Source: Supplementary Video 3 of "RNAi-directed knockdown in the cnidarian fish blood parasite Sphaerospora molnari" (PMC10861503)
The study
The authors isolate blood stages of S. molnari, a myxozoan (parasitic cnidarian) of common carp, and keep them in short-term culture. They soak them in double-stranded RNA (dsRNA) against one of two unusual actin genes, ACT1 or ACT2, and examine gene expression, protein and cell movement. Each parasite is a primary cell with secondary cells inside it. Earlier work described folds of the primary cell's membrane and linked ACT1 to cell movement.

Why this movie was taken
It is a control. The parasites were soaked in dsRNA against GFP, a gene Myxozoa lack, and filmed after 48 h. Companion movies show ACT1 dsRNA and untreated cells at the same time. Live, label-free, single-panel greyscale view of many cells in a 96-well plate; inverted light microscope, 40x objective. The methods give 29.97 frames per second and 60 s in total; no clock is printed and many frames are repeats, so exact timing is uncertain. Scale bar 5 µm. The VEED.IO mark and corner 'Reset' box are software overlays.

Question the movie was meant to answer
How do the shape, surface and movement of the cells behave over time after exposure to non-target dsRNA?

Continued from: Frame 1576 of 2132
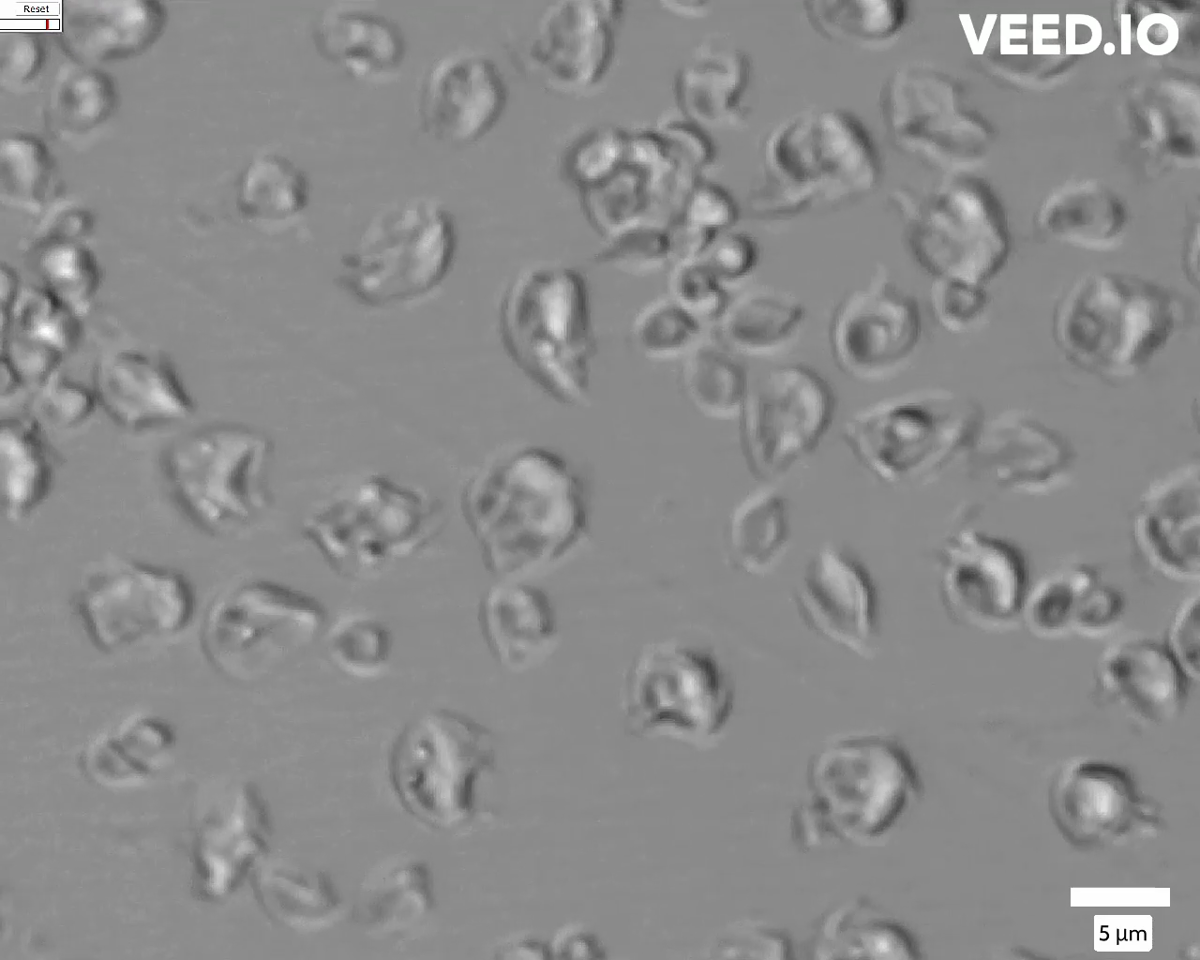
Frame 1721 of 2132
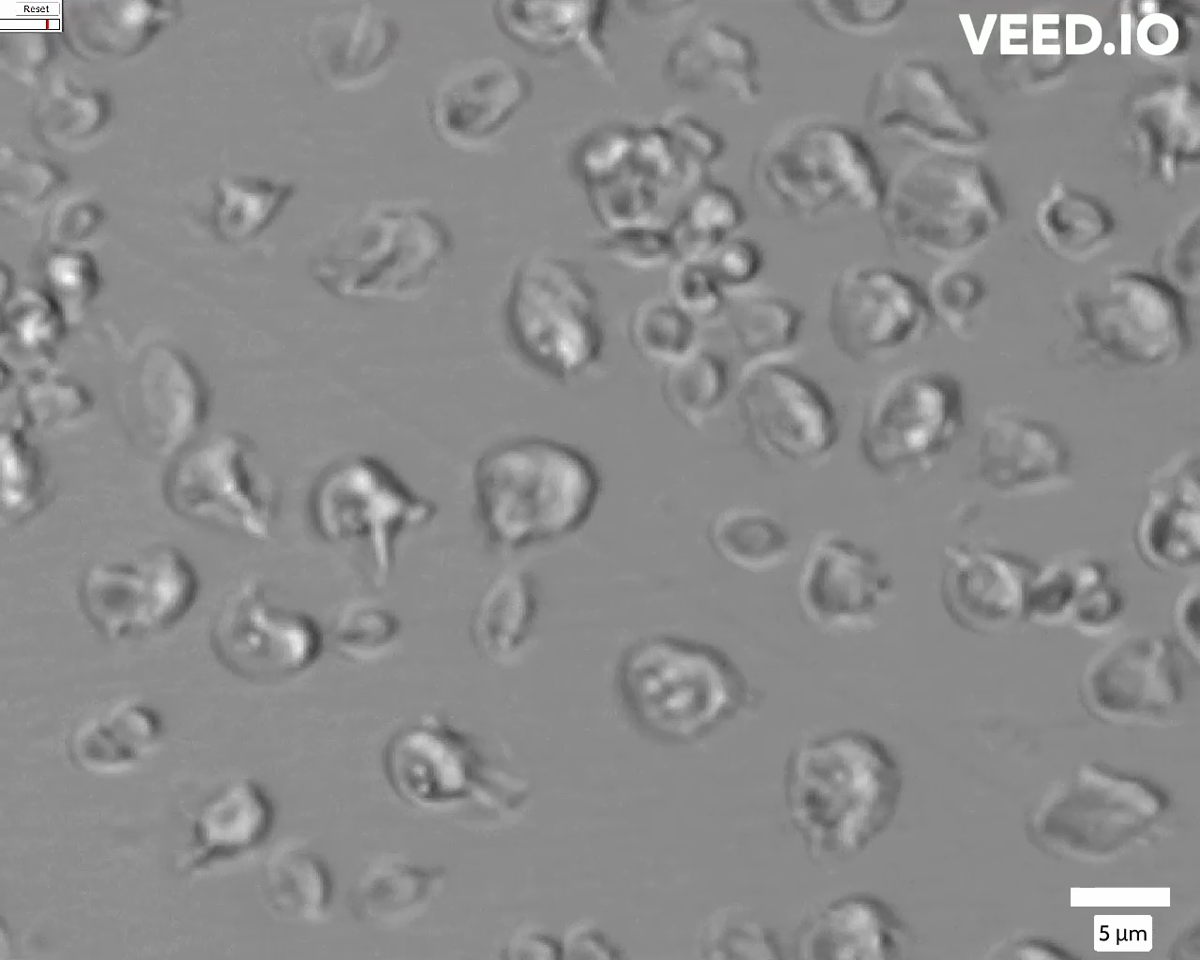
The parasites still convert quickly between compact and spread forms. The cell just above the scale bar, compact for some seconds, withdraws its short arms into a narrow, strongly refractile body, then opens within about a second at the nominal rate into a broad, pale sheet with a ridge. Release of cortical tension probably lets gathered membrane spread, though turning from edge-on to face-on could exaggerate the change. Among the crowded cells below the clump, one compacts twice in quick succession, first behind a long point, reopening each time and ending as a smooth oval.

Protrusion follows different patterns. The cell left of centre with the ragged flap ends as a dome with two tails, so actin assembly can probably act at two sites at once. The long-skirted cell below it keeps its dome and folds on opposite sides throughout. A pair of small internal spots stays on the domed flank all this time, so the cell rocks rather than rolls over and its folding side is truly retained. In the lower mid-field, a cell retracts a hooked tail and smooths, exposing rounded inner outlines that may be secondary cells. The three-lobed group stays steady. Motility shows no obvious decline.

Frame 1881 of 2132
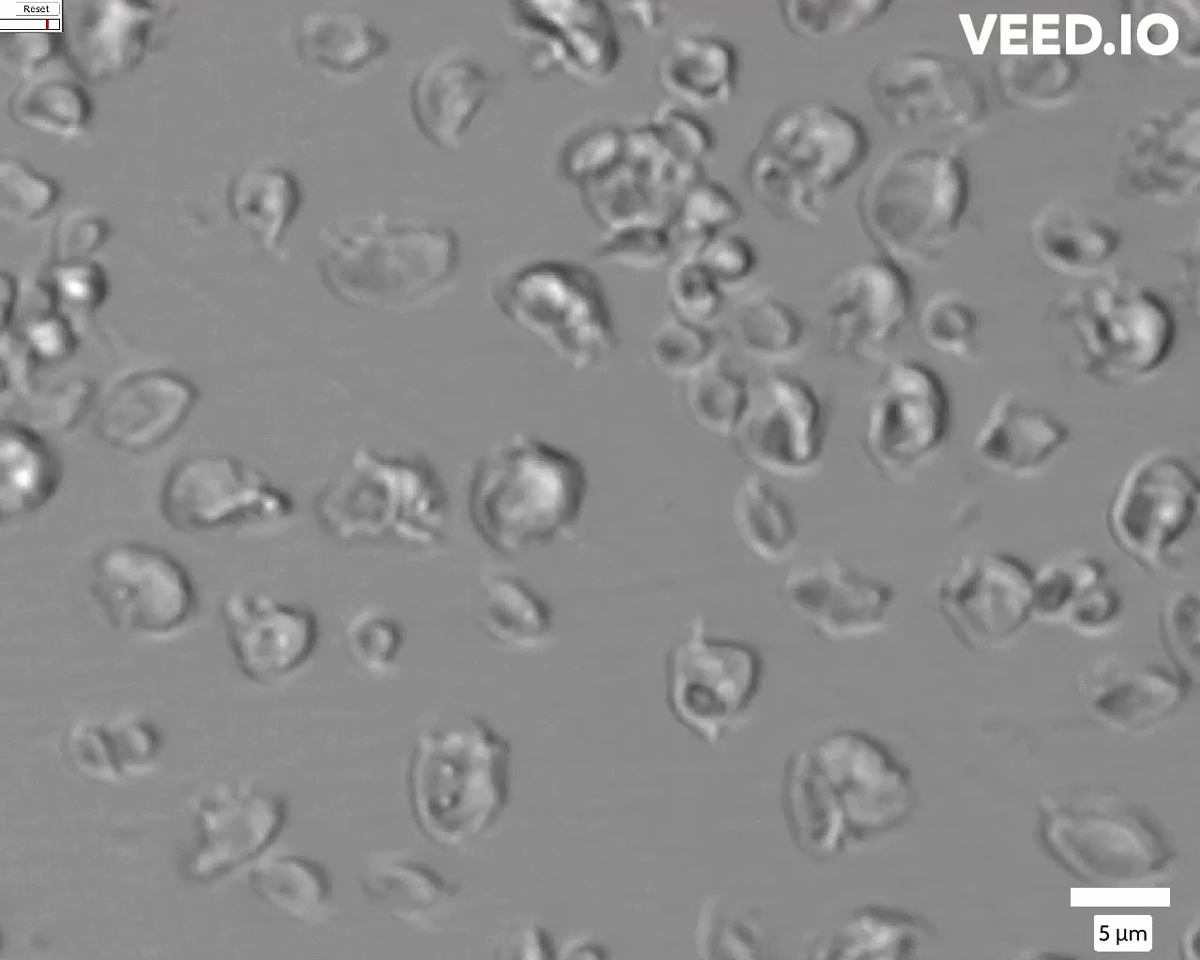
The parasites still compact and recover, and polarity now looks persistent in some cells but not all. Right of the clump, a rounded cell contracts within about a second at the nominal rate into a dense, bright body with one tapered tail, reopens, passes through a teardrop form and ends as a dome with a ragged skirt. Near the field's edge, a domed cell spreads until its folds surround it, then restores its dome and fringe on the same sides as before. Its cortex may keep some memory of where actin assembles, though the dome lies on the rim darkened by the oblique contrast.

By contrast, the long-skirted cell in the lower field, which had folded on one side for many seconds, draws in its tail and develops points at both ends, then folds along both flanks. Its pair of small internal spots hardly moves meanwhile, so a roll is unlikely to explain the change; the folding site itself probably spread. The spots are probably granules or other contents rather than surface folds.

The two-tailed dome gathers into one main tail, then frays into a ragged sheet, showing again that focused protrusion can disperse. The three-lobed group stays steady.

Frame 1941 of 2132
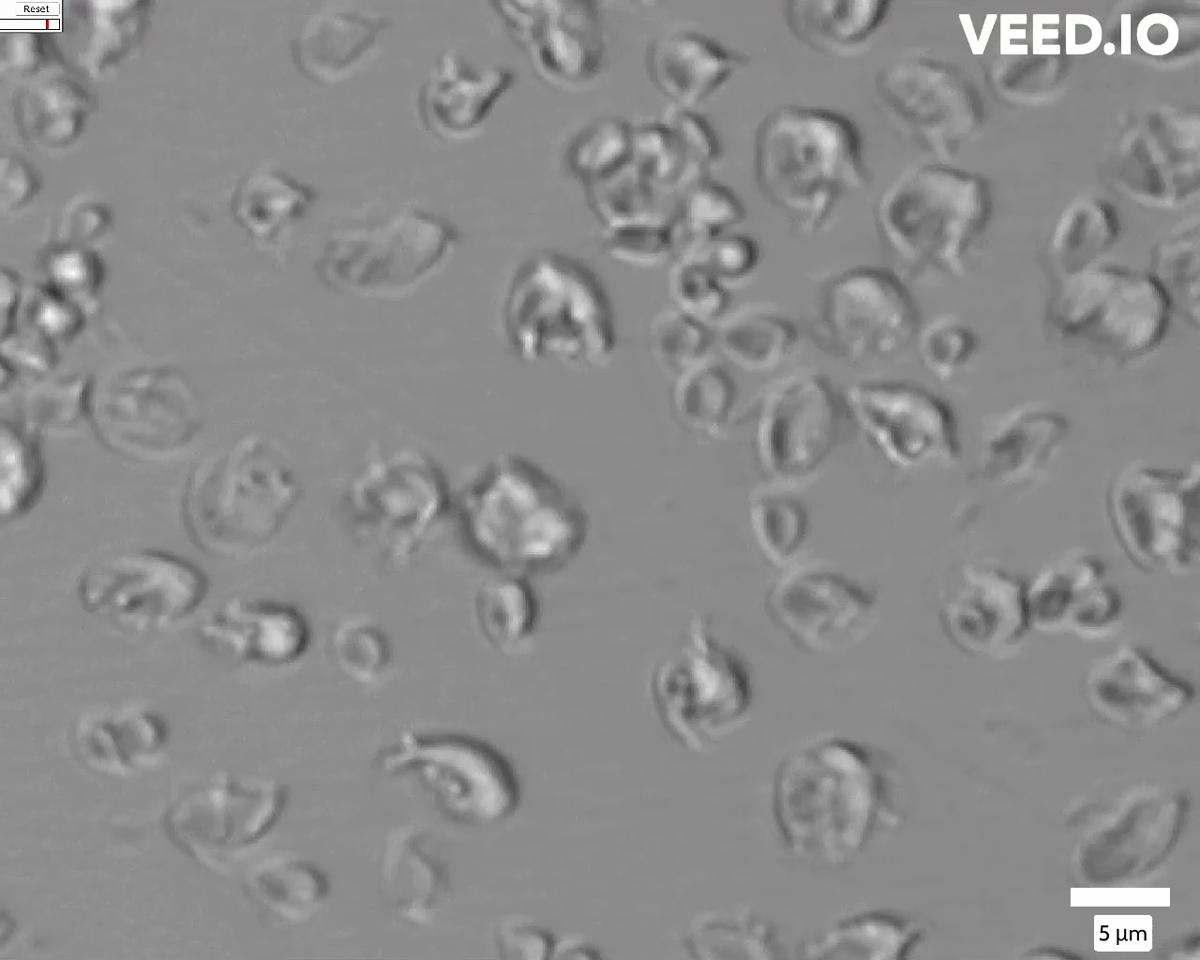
The parasites again gather scattered folds into single tails, and one cell that had lost its polarity regains it at a new site. The long-skirted cell in the lower field, last seen folding along both flanks, smooths into an oval, raises a tail at one end and bends into a comma shape with a smooth outer curve. The new tail points nearly opposite to the one it bore for much of the movie. Actin assembly probably refocused at a different end while the cortex contracted unevenly along one side, although a quick turn could have carried the old site round.

Right of the clump, one cell's fringe gives way to a thin tail that reaches its neighbour below, then is gone within about a third of a second at the nominal rate as the cell rounds up. Both cells keep reshaping, so this was brief contact or overlap rather than adhesion.

Left of centre, a cell with a knobbed tail spreads into a pale disc, while a nearby cell below compacts into a dense body with short arms. Such opposite changes again favour cell-by-cell control. The three-lobed group stays steady.

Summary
Blood stages of *S. molnari* move by continually remodelling the primary cell's surface. Folds rise, gather into ridges or tails and withdraw, probably through actin turnover and myosin-driven contraction; neither is labelled here, but inhibitors of both disrupt this movement (PMC5159882). Times below are nominal (frame number/29.97). Live footage ends at frame 1941, nominally 65 s against a stated 60 s, so they may run slightly long.

At the start, many cells already carried points, flaps and skirts. By about 5 s (frame 161) they had reshaped, each on its own schedule, and a lens-shaped cell had turned and turned back. By 24 s (frame 716) a domed cell had turned with its folds. Around 36 s (frame 1076) a tail had regrown on about the side where one was lost. Around 47–48 s a cell below the clump shrank within half a second into a refractile body and reopened as fast (frames 1393–1449). Cells were still forming tails at 65 s. Seven tracked large cells, 5–6 µm across, ended 1–3.5 µm from where they began, less than one cell width.

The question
The movie answers its descriptive question clearly: after 48 h with GFP dsRNA, most large parasites keep folding, unfolding and turning on the spot. Overall frame-to-frame change is the same in the first, middle and last third, so there is no decline. After about half a second, large cells resemble their earlier image only partly (correlation 0.5–0.7), against about 0.9 for the lobed groups and clump. Flow or focus drift therefore does not explain the movement, although the two-lobed pair rolled and drifted.

As a control it is partial. The ACT1 movie is described as losing axial motility while folds continue, so turning, not folding, is the critical readout. Over about half a second, typical image similarity was 0.65 here, 0.48 in the untreated 48 h movie and 0.78 in the ACT1 movie, with overlapping ranges. Cells here thus change faster than with ACT1 dsRNA, but perhaps not as fast as untreated ones. Each is one field with its own contrast, crowding and uncertain playback rate, and folding and turning are mixed, so this cannot rank them. ACT1 expression cannot be judged.

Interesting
1. Compaction is fast and reversible (frames 1393–1449, 1537–1697, 1641–1713). Cells contract in about half a second and reopen as quickly, after one to several seconds compact, suggesting contractile cortex and stored membrane folds. I am fairly confident of the shape change, less of its cause, because edge-on turning adds to it. Fast volumetric imaging with a membrane dye, with and without myosin or actin inhibitors, would test this.

2. Protrusion sites are remembered briefly. In eight tracked cells the direction of the longest protrusion was correlated for about 2 s and random by 17 s. One cell folded on one side for nearly 19 s while its internal spots stayed on the other (frames 1161–1721), then regrew a tail nearly opposite. Earlier work reported no leading edge (PMC5159882), so this would be a transient polarity. My confidence is moderate: the oblique contrast shades the same rim of every cell and favours one direction. Live actin and nuclear labels, tracked in three dimensions, could settle it.

3. Some small cells also form points and hooks (a small cell near the field's edge, frames 1249–1345). At 3–4 µm they match two-celled blood stages (PMC8833907), whereas the lone round cell does little. Confidence in the movement is high, in identity moderate. Nuclear staining after filming would test it.

